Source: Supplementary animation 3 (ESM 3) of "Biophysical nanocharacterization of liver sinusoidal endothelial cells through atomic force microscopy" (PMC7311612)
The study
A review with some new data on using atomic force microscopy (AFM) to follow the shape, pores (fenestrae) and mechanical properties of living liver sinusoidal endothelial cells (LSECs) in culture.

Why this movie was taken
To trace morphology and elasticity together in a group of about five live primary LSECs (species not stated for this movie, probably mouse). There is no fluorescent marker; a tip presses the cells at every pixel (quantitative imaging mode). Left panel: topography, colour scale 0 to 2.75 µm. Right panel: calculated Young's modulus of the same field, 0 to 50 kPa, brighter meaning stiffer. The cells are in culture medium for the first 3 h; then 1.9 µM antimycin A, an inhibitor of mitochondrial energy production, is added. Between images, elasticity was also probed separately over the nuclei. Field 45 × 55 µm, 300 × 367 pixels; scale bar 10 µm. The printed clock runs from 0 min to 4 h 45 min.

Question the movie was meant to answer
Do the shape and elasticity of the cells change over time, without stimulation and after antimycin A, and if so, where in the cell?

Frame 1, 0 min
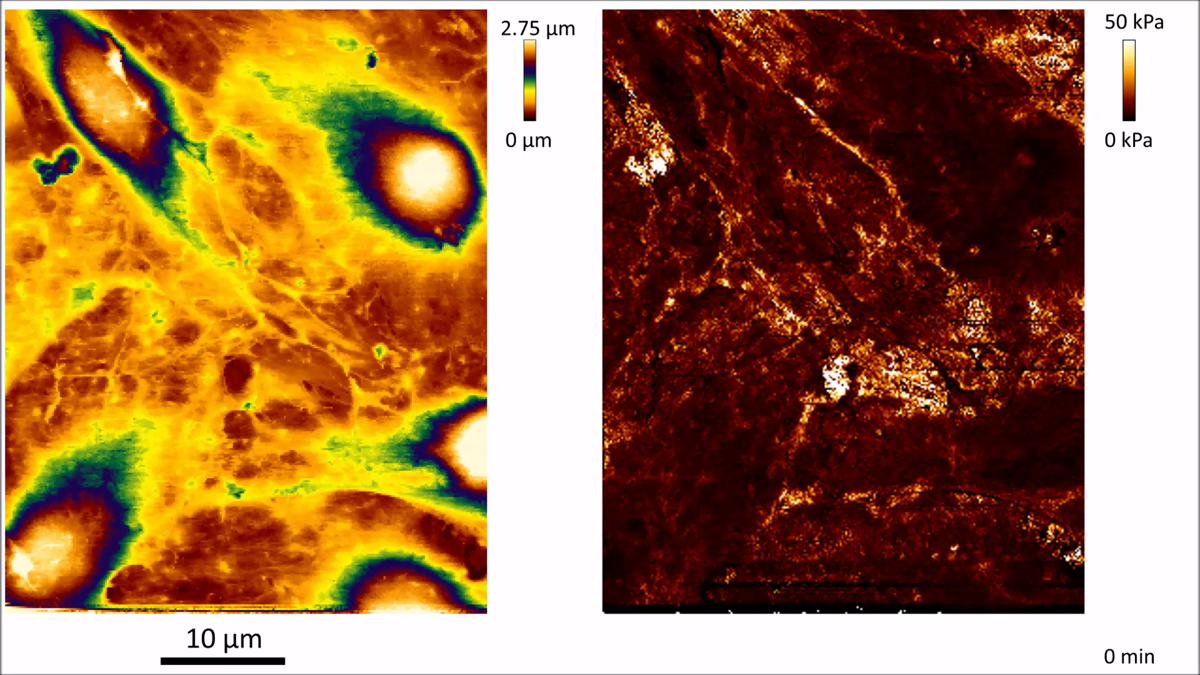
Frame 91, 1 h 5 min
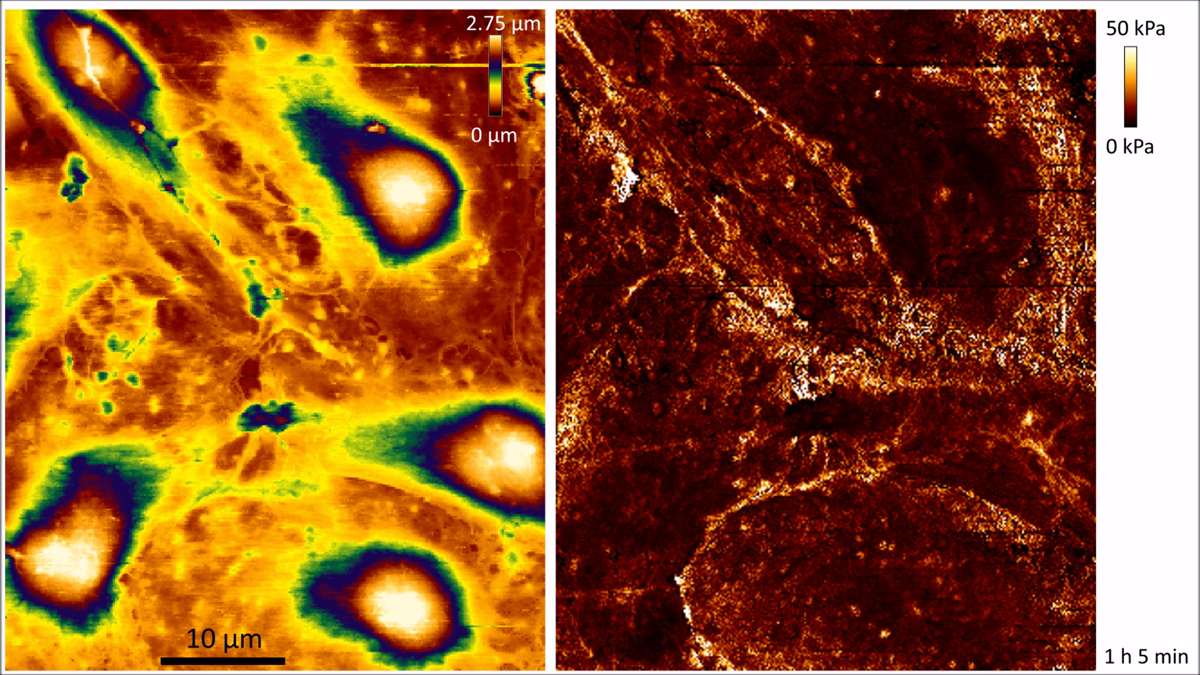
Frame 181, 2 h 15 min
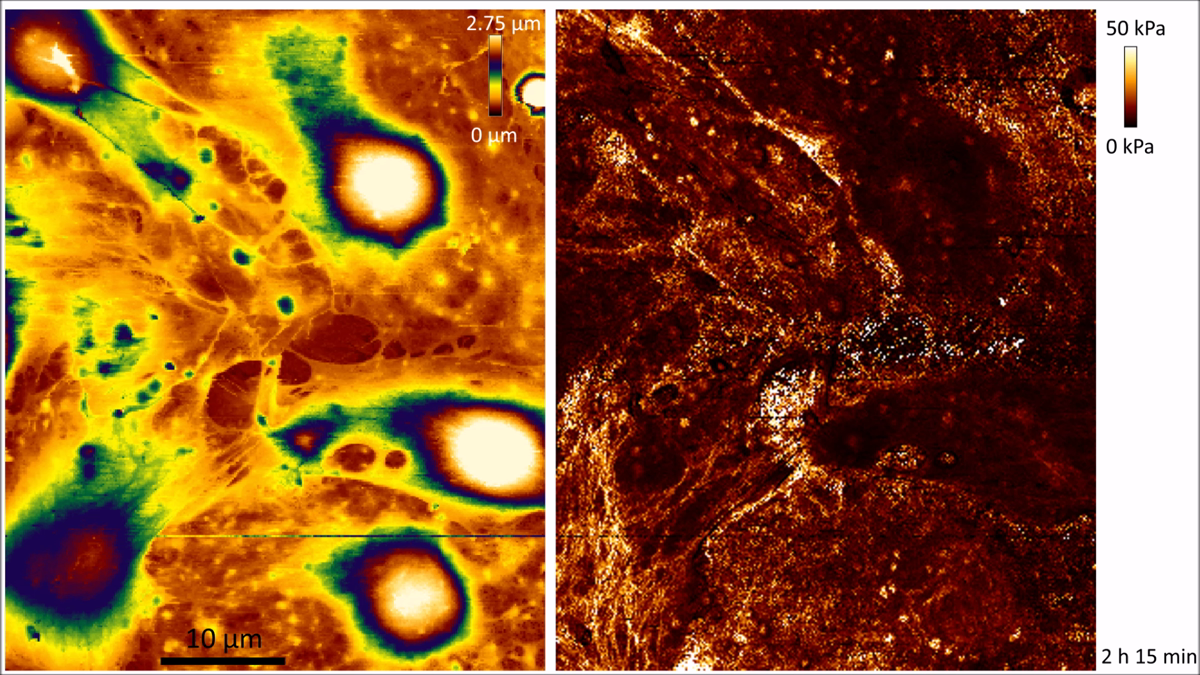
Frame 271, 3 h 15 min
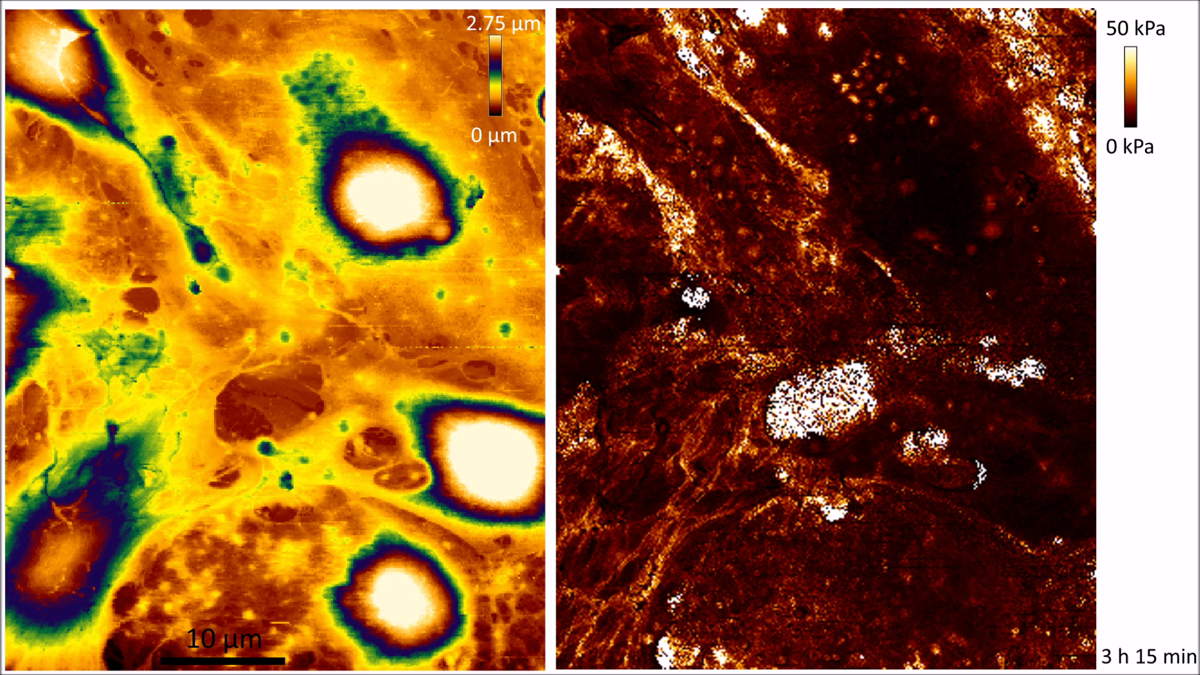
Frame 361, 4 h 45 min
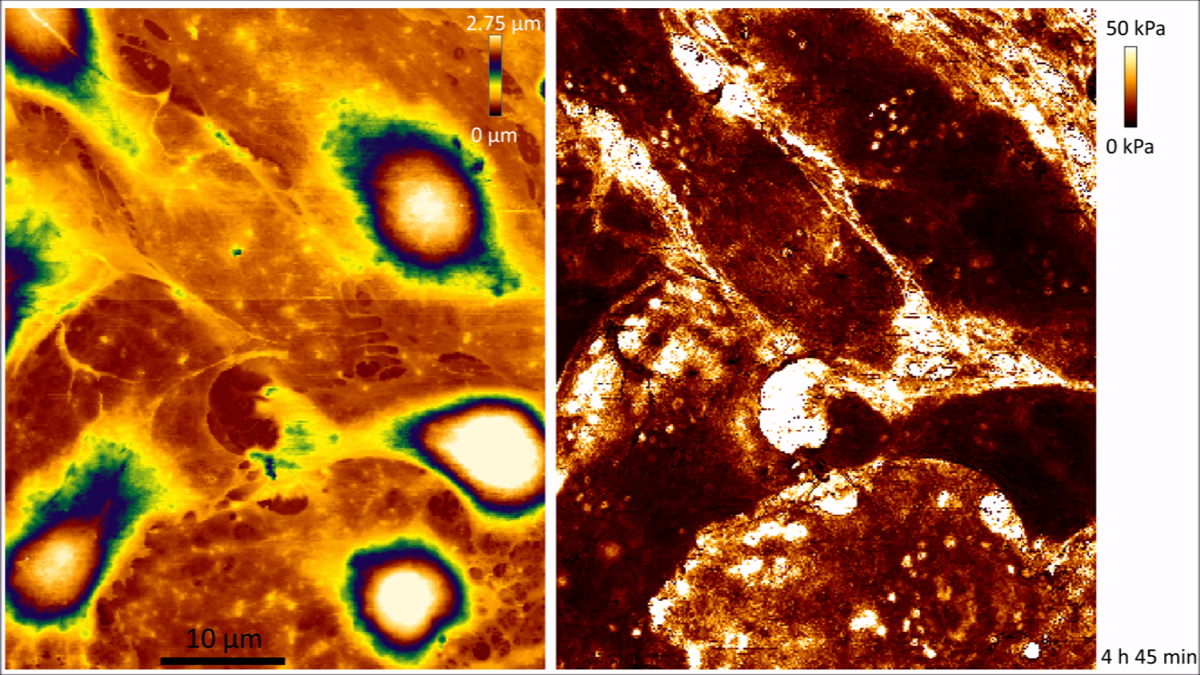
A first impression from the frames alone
Reversible flattening and stiffening of one cell before the drug, with transient parallel fibres. Seen: the dome drops and nearly parallel stiff fibres cross it at 2 h 15 min. At 3 h 15 min it is taller and softer, with fewer and more oblique fibres. At 4 h 45 min the fibres are gone and the height is recovered. Known: stress fibres occur in some cultured LSECs and can compress the nucleus. Inference: this may be a spontaneous contractile episode lasting an hour or more, possibly caused by pulling from neighbours or repeated tip contact. It begins before antimycin, but the final fibre loss could include a drug effect.

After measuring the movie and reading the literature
One liver cell flattened and stiffened before drug
Before any drug, one of five scanned liver vessel-lining cells lost at least 0.6 µm of height over its nuclear bulge and became about 2.5 times stiffer than its neighbours as aligned fibres crossed it; its height partly returned an hour later, but its extra stiffness disappeared only in the image taken after the drug.

In 1 of 5 liver sinusoidal endothelial cells, the nuclear dome flattened and stiffened before the drug; its height then partly returned. The stronger claim, a complete reversible cycle without drug, is not supported. The tests it needs (actin and nuclear labels, myosin inhibition, unscanned cells) cannot be run here, and one test I could run went against it.

The movie is five stills. Decoded from the colour scale, the lower-left dome is at least 2.72 µm high at 0 and 1:05, 2.07 µm at 2:15, 2.40 µm at 3:15 and about 2.71 µm at 4:45; its median modulus is 4.8, 5.6, 15.0, 8.4 and 5.0 kPa. The rise holds at equal local height. Aligned stiff fibres cross it near vertical at 2:15 and obliquely at 3:15, above a shuffled control, and are absent at 4:45.

The onset is cell-specific: from 1:05 to 2:15 its modulus rises 2.67-fold while the other four change by 0.5 to 1.34-fold. The softening is not: from 2:15 to 3:15 all five domes fall by a similar factor, 0.56 to 0.71. Relative to the other domes this cell is 0.87, 2.52, 2.23 and 0.98 from 1:05 onward. Its extra stiffness and fibres thus vanish only across the antimycin step, added after 3:15. Partial height return before the drug is its own, beyond a 0.05 µm background shift.

Other measurements also count against a neat cycle. Alignment does not fall by 3:15, volume is not regained at 4:45, scaled fibre contrast is ordinary, and the upper-left cell also has aligned fibres without flattening. The fibres continue above and below the dome, so they may belong to a neighbour.

The best explanation is tense actin bundles over the nucleus; actin-capped fibroblasts are similarly lower and about three times stiffer. This is inference: cause, contraction and nuclear compression are untested, and the authors do not exclude remodelling by the tip.

The paper calls control changes minor and shows only the 1:05 and 4:45 images. Its Fig 5a shows one of two control cells stiffening, the nearest known result. Flattening with fibres and partial height return is what is left as new, in one cell. The other movies, sampled, cannot test it. It is a modest new case of a known kind, useful as a caution about control variability and about comparing modulus between images without a reference.

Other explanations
1. Field-wide instrumental or medium change (tip, calibration, temperature, pH): likely (about 65%) for the 2:15 to 3:15 softening, since 5 of 5 domes fall by a similar factor (0.56-0.71), background modulus also falls (7.4 to 6.4 kPa). Under 5% for the onset: over 1:05 to 2:15 LL rises x2.67 while the others change x0.9, 0.5, 1.34 and 1.16.

2. Tip provocation by scanning and by force maps pressed on nuclei: about 35% as trigger (can coexist). The authors do not exclude it. Against: only 1 of 5 scanned cells flattened.

3. Neighbour's lamella or fibres over the dome: about 25%. For: aligned fibres continue above (69 deg, coherence 0.27) and below (97 deg, 0.48) the dome at 2:15, and cell borders are unclear. Against: dome position stable, no overriding edge seen. Continuity also fits the cell's own long bundles.

4. Drug effect: excluded for onset and for partial height return. Not excluded, and now a leading possibility (about 50%), for loss of fibres and of excess stiffness by 4:45.

5. Thin-sample effect: rejected at matched height. Scan streaks: under 2%, fibres are not horizontal. Height offset: background shifts by about 0.05 µm, too small for a drop of 0.6 µm or more.

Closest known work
Nearest: PMC7311612 itself (opened; Fig 5a): 1 of 2 unstimulated LSECs stiffens over its nucleus. Left as new: simultaneous dome flattening, fibres across it, and partial height return, in 1 of 5 cells.

PMC6453879 (opened, passages): actin-capped fibroblasts are about 3 times stiffer and lower; latrunculin raises and softens. Same pairing, but between cells or by drug, not followed over time in one unstimulated cell.

PMC5613353 (opened, passages): spontaneous hour-scale modulus swings over nucleus and periphery in brain endothelial cells; no fibre or height change reported in the passages read.

PMC5811453 (opened, passages): spontaneous stiffness oscillations in vascular smooth muscle cells, myosin suggested; probed off the nucleus, shorter periods.

PMC5554186 (opened, passages): rare live LSECs with thick stress fibres and fewer fenestrae.

PMC9456121 (opened, passages): drug-induced LSEC stress fibres and rounding.

PMC4869747 (opened, passages): stress fibres set stiffness, less over nuclei.

PMC11556108 (opened, passages): LSEC stiffness and cytoskeleton in inflammation.

PMC5730574 (opened, little returned); PMC5974301 (search opening only): loss of actin cables raises nuclear height.

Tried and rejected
Rejected claim: pre-drug, cell-specific reversal of stiffness. Normalising to the four other domes removed most of it. My earlier reading, that the upper-right cell rules out drift, holds only up to 2:15; it too fell x0.61 by 3:15. 'Fewer fibres at 3:15' is not supported by alignment. Fibre contrast relative to dome stiffness does not separate LL from other cells. Volume did not recover by 4:45. Rejected artefacts: calibration as cause of the onset, thin-sample effect, scan streaks, height offset. The overlay test was run by measuring fibres above and below the dome and is inconclusive. Gap areas include some scale-bar text in the lower box, constant between images. Height decoding of the first image was repaired by hand-seeded filling. Other domes are clipped at 2.75 µm, so small height losses in them would be missed.

